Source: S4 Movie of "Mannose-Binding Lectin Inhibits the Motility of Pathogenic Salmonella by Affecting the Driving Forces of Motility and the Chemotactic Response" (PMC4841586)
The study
The authors add human MBL, a serum protein of innate immunity, to Salmonella enterica serovar Typhimurium and test what it does to swimming, single flagellar motor rotation, intracellular pH, membrane potential and chemotaxis.

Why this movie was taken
It is the untreated control (motility buffer, no MBL) of the tethered-cell assay. Flagella are sheared short with a needle and a cell is attached to the glass through a single flagellum by anti-flagellum antibody, so that turning of that motor is read out as turning of the cell body. The caption does not name the strain; the text cites the movie with the wild-type (st1wt) data. Dark-field microscopy, 40× objective, no fluorescent marker: the cell body is bright on a dark background. One small cropped field, 50 × 50 pixels. The methods give 10 ms between recorded images, but the file repeats many frames (about 477 distinct of 2859), so real time per file frame is uncertain. No clock or scale bar is given.

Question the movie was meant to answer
How does a single flagellar motor behave without MBL, in direction, speed and any changes of direction?

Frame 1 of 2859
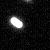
A *Salmonella* cell is tethered to the glass by one sheared flagellum, so its flagellar motor should turn the cell body instead of a free filament. From other work, MotA/MotB stator units anchored in the cell wall let protons flow down the proton motive force into the cytoplasm and push on FliG in the rotor's C-ring. At the high load of a tethered body the motor turns slowly, near its maximum torque, and its speed roughly tracks the proton motive force. Direction is set by chemotaxis: phosphorylated CheY binds FliM and FliN and flips the motor from counterclockwise, which bundles the filaments for a run, to clockwise, which causes a tumble. Body rotation therefore reports both energy supply and switching, the two outputs MBL might alter; this untreated cell gives the baseline.

The cell is a short, intact-looking rod, scattering light strongly, with no constriction that would suggest division. Both poles appear with similar clarity, so the body probably lies nearly parallel to the glass. The flagellum and its attachment point are invisible here; the pivot will have to be inferred from whichever part of the body stays put. One frame fixes a starting orientation but cannot show whether the motor is turning, or which way.

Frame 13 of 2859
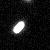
The flagellar motor is running: it swings the cell body through about a quarter turn, counterclockwise as displayed, with no reversal at the sampled orientations. The two poles look alike, so body angle alone would also allow a clockwise quarter turn. Only the counterclockwise reading keeps one fixed pivot, roughly midway between the cell's middle and one pole; a clockwise turn to the same place would have to cover about three quarters of a circle. The near pole makes a short arc while the other sweeps widely, as expected if the motor driving the body sits off-centre. A wobble from thermal motion would probably be smaller and less consistently directed.

Proton flow through the stators is therefore probably sustaining torque against the drag of the whole body, at about 8° of rotation per file frame, with no stop. Body direction gives the motor's CCW or CW state only once the viewing side is known, and the background does not state it.

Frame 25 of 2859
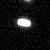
The flagellar motor keeps driving the body the same way, counterclockwise as displayed, through roughly 100° at the same pace of about 8° per file frame. No reversal appears at the sampled orientations. The longer arm swings around a pivot still between the cell's middle and one pole, which strengthens the off-centre tether reading. Because the body centre follows the arc, the two poles can be told apart and a half-turn mix-up is unlikely.

The similar pace suggests fairly steady torque against body drag, as expected if the stators have a stable proton motive force, though this is inferred. Successive file frames look like separate exposures, so if each is 10 ms apart the motor turns at about 2 revolutions per second. From other work, a tethered *E. coli* has a rotational drag near 150 pN nm s (PMC8440544); with that value the motor would produce roughly 2,000 pN nm, about its known maximum (PMC9133114). This speed is therefore plausible for a fully loaded motor. Without a reversal, this short stretch cannot show how often CheY-P switches the motor.

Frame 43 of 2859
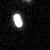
The flagellar motor holds its direction, turning the body about 150° further counterclockwise as displayed, which brings the cell close to one full revolution since the start with no reversal seen. The pace stays near 8° per file frame, with a scatter between successive orientations small enough to fit reading error or thermal jitter on a steady torque. The estimate of about 2 revolutions per second stands if file frames are 10 ms apart, and the body does not pause.

The pivot appears to lie between the cell's middle and one pole, but also off the midline toward one flank. This refines the earlier pivot estimate and fits *Salmonella*'s known peritrichous flagella, which arise along the sides; a bent hook or tilted body could produce a similar offset. Steady one-way rotation suggests that CheY-P binding has not switched the rotor here, though one turn is too short to judge switching frequency.

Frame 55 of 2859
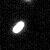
The flagellar motor keeps turning in the same direction and carries the cell past its first full revolution, to nearly one and a fifth turns. The body swings about another 90° counterclockwise as displayed, still at 7–8° per file frame, with no reversal. Entering a second turn at the same pace argues against drag or sticking to the glass at one angle, so the tether probably acts as a freely turning pivot.

The body centre stays at a nearly constant distance from that pivot, which again falls off the midline. This supports attachment through one flagellum on the flank, although a bent hook remains possible.

In *E. coli* at high load, each stator unit adds a similar increment of speed, and tethered *Salmonella* motors carry about ten units (PMC8163892). The steady pace therefore suggests that neither the number of working stators nor the proton motive force changed greatly here. Gain or loss of one unit in about ten would change the pace by less than 1° per file frame, too little to detect over one turn. CheY-P-driven switching is still not seen.

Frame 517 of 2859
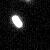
The flagellar motor has carried the body through nearly nine more turns, all counterclockwise as displayed, but not at constant speed. The pace falls gradually from about 2.2 to 1.8 revolutions per second, then the body almost halts at one orientation around frames 326–340 before speeding up again over the next half turn. By the end it is back near 2.1, so the opening speed is recovered rather than simply unchanged. These rates assume 10 ms per file frame.

The near-halt passes smoothly through slow and then fast rotation, with no backward movement. A brief drag of the body against the glass would do this; so would a short dip in motor torque, and body rotation cannot separate them. The quick recovery argues against a lasting loss of stator units or proton motive force.

The body centre still circles the same off-midline pivot at the same radius, so the antibody-held flagellum has neither slipped nor let go.

About 4.6 s of file time has passed without a change of direction. In *E. coli*, clockwise spells last about 0.8 s on average (PMC7696710), so one of that length would have shown. CheY-P-driven switching is at least not frequent in this motor so far.

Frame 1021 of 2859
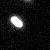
The flagellar motor turns the cell nine more times in the same direction, but the body stops dead once on the way. Around frame 675 it goes from full speed, about 2.2 revolutions per second at 10 ms per file frame, to rest within about a tenth of a second. It then holds one orientation for about 0.5 s, shifting by no more than a few degrees, and moves off the same way at close to its usual speed. The background keeps changing while the body is still, so this is a real stop, not a frozen recording. A much shorter hitch follows near frame 911.

The stop lies at nearly the same body angle as the earlier near-halt, as if one side of the cell caught on the glass. In other work, slowly turning tethered *Salmonella* stop occasionally through contact with the surface (PMC8163892). A motor pause is the main alternative, but a twisted hook would probably let the body coast to rest more gradually. Sticking is therefore the likelier reading, with modest confidence.

After the stop the body runs at about 1.9 revolutions per second around the same off-midline pivot, so the tether survived. No reversal occurs on either side of the stop, at about 10 s of file time.

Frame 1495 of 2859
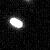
The flagellar motor keeps its direction through eight more turns, but runs slower and stops once. The pace falls to about 1.5 revolutions per second near frames 1200–1300 (10 ms per file frame), from about 1.9 before, then largely recovers. Near frames 1421–1430 the body decelerates over a few tens of milliseconds and stands still for about 0.2 s. It then restarts the same way at 1.8–1.9 revolutions per second. The last turn is long because of this stop, not because the motor has weakened steadily.

This stop comes at a different body angle from the long one, so a single fixed obstacle cannot explain both. Brief sticking at more than one contact point, or a motor pause, fits better; the more gradual deceleration here leaves a pause open. Losing a couple of roughly ten stator units, a small fall in proton motive force or extra drag near the glass could each explain the slow second before it. Body rotation alone cannot separate these.

The body centre follows the same circle around the same off-midline pivot, so a failing tether is unlikely. No MBL is present, so slowing and stops of this size belong to baseline variation. At about 15 s, no CheY-P-driven reversal has appeared.

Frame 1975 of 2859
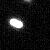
The flagellar motor turns the body nine more times the same way, with no stop and no reversal. Its pace rises slowly from about 1.8 revolutions per second after the last stop to nearly 2.0, at 10 ms per file frame, so the slowing has not continued. The individual steps vary by roughly a quarter around this mean, more than reading error alone would give, and probably include thermal jitter and small changes in torque or drag.

The gradual recovery could mean that lost stator units were replaced. In *E. coli*, units exchange with a membrane pool over about a minute (PMC9426426), and in tethered *Salmonella* binding appears as stepwise jumps in speed (PMC8163892). No clear jump stands out here, so easing surface drag is at least as likely. A progressive loss of proton motive force is now less likely.

The body circles the same off-midline pivot, so the tether holds. About 20 s of file time has passed in one direction, which makes infrequent CheY-P switching in this motor more likely than chance.

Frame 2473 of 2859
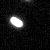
The flagellar motor runs steadily at about 2.0 revolutions per second, close to its opening pace, and turns the body about ten more times counterclockwise as displayed. There is no stop, no reversal and no lasting slow spell in this stretch, which is the most uniform so far. The earlier slow spells were therefore reversible.

One turn returns the body to nearly the same orientation and place around the off-midline pivot, so the tether has not crept noticeably. Steady speed at high load suggests that the untreated cell holds its proton motive force and its number of working stators nearly constant for about 5 s, at 10 ms per file frame.

The motor has now kept one direction for about 25 s. Equal time in both states is therefore very unlikely, and any reversal must have been shorter than about 0.1 s to escape notice. CheY-P binding is probably staying mostly on one side of the switching threshold. A sudden load can also hold an *E. coli* motor counterclockwise until it adapts over minutes (PMC8440544), so recent tethering might contribute.

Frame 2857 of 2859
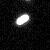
The flagellar motor ends the movie turning in the same direction and clearly faster. Between about frames 2500 and 2600 its pace climbs from roughly 2.2 to 2.9 revolutions per second, at 10 ms per file frame, and then holds that plateau for the last 2.5 s. This is about 45% above the preceding steady stretch, with nearly eleven turns, no stop and no reversal. The body keeps the same length and the same off-midline pivot, so neither a changed tether point nor a visible tilt explains it. Every part of the turn speeds up, which argues against relief of drag at just one angle.

Recruitment of several stator units within about a second could cause it. In tethered *Salmonella*, binding of units raises speed in successive jumps, and rotation itself promotes binding (PMC8163892). A higher proton motive force, or the body lifting slightly from the glass, would also do it. At high load all three give the same readout.

Over roughly 29 s, this untreated motor shows sustained torque, two real stops, a variable speed and one direction. No CheY-P-driven reversal is seen. In any one cell, an MBL effect on speed would have to exceed this variation.

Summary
In this untreated *Salmonella* cell, one flagellar motor turns the whole body around an antibody-held flagellum, with a pivot off the midline. From other work, proton-driven MotA/MotB stators push on the rotor, and CheY-P sets direction. Successive file frames look like separate exposures rather than repeats, so at 10 ms each the movie lasts about 29 s. There is no clock, and all speeds depend on that interval.

The body makes about 57 turns, all counterclockwise as displayed, averaging 2.0 revolutions per second. With a published tethered-cell drag (PMC8440544) this needs roughly 2,000 pN nm, near the known maximum torque (PMC9133114). It nearly halts around frames 326–340 and stands still at about 676–721 (0.5 s) and 1431–1451 (0.2 s). Each time it continues the same way. It is slower, about 1.5 revolutions per second, around frames 1200–1300. Between about frames 2500 and 2600 it speeds up to about 2.9 and stays there.

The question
Partly answered. Without MBL, this motor turns persistently one way: the body was followed in every fifth file frame and never turned back beyond a few degrees of drift while standing still. A reversal lasting under about 0.1 s could be missed. Speed is about 1.5–2.2 revolutions per second for most of the movie, apart from the stops, rising to about 2.9 at the end. Whether the motor is in its CCW or CW state is unknown without the viewing side. One cell cannot define wild-type switching or test MBL's effect.

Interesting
1. The motor speeds up late by about 45%, within about 1 s, and stays fast for the last 2.5 s. Stator recruitment, rising proton motive force or lower drag could explain it. I am confident the change is real, because it is sustained and present at every body angle, but unsure of the cause. A fluorescent MotB and a membrane-potential dye in the same cell would separate these causes.

2. The body stops twice and resumes in the same direction. The stops are real, since the background keeps changing while the body is still. Sticking to the glass is likelier for the long one: it begins abruptly, at the angle of the earlier near-halt, and surface contact is known to stop slowly turning tethered *Salmonella* (PMC8163892). Motor pauses remain possible, especially for the shorter stop. A better-blocked surface and a *cheY* mutant would test the two.

3. No reversal appears in about 57 turns over some 29 s, although clockwise spells in *E. coli* average about 0.8 s (PMC7696710). CheY-P may be well to one side of the switching threshold, this motor may switch rarely, or recent loading may suppress switching for minutes (PMC8440544). I am sure of the observation, unsure of the cause. Minutes-long records of many wild-type, *cheY* and *cheZ* cells, with attractant or repellent steps, would test it.

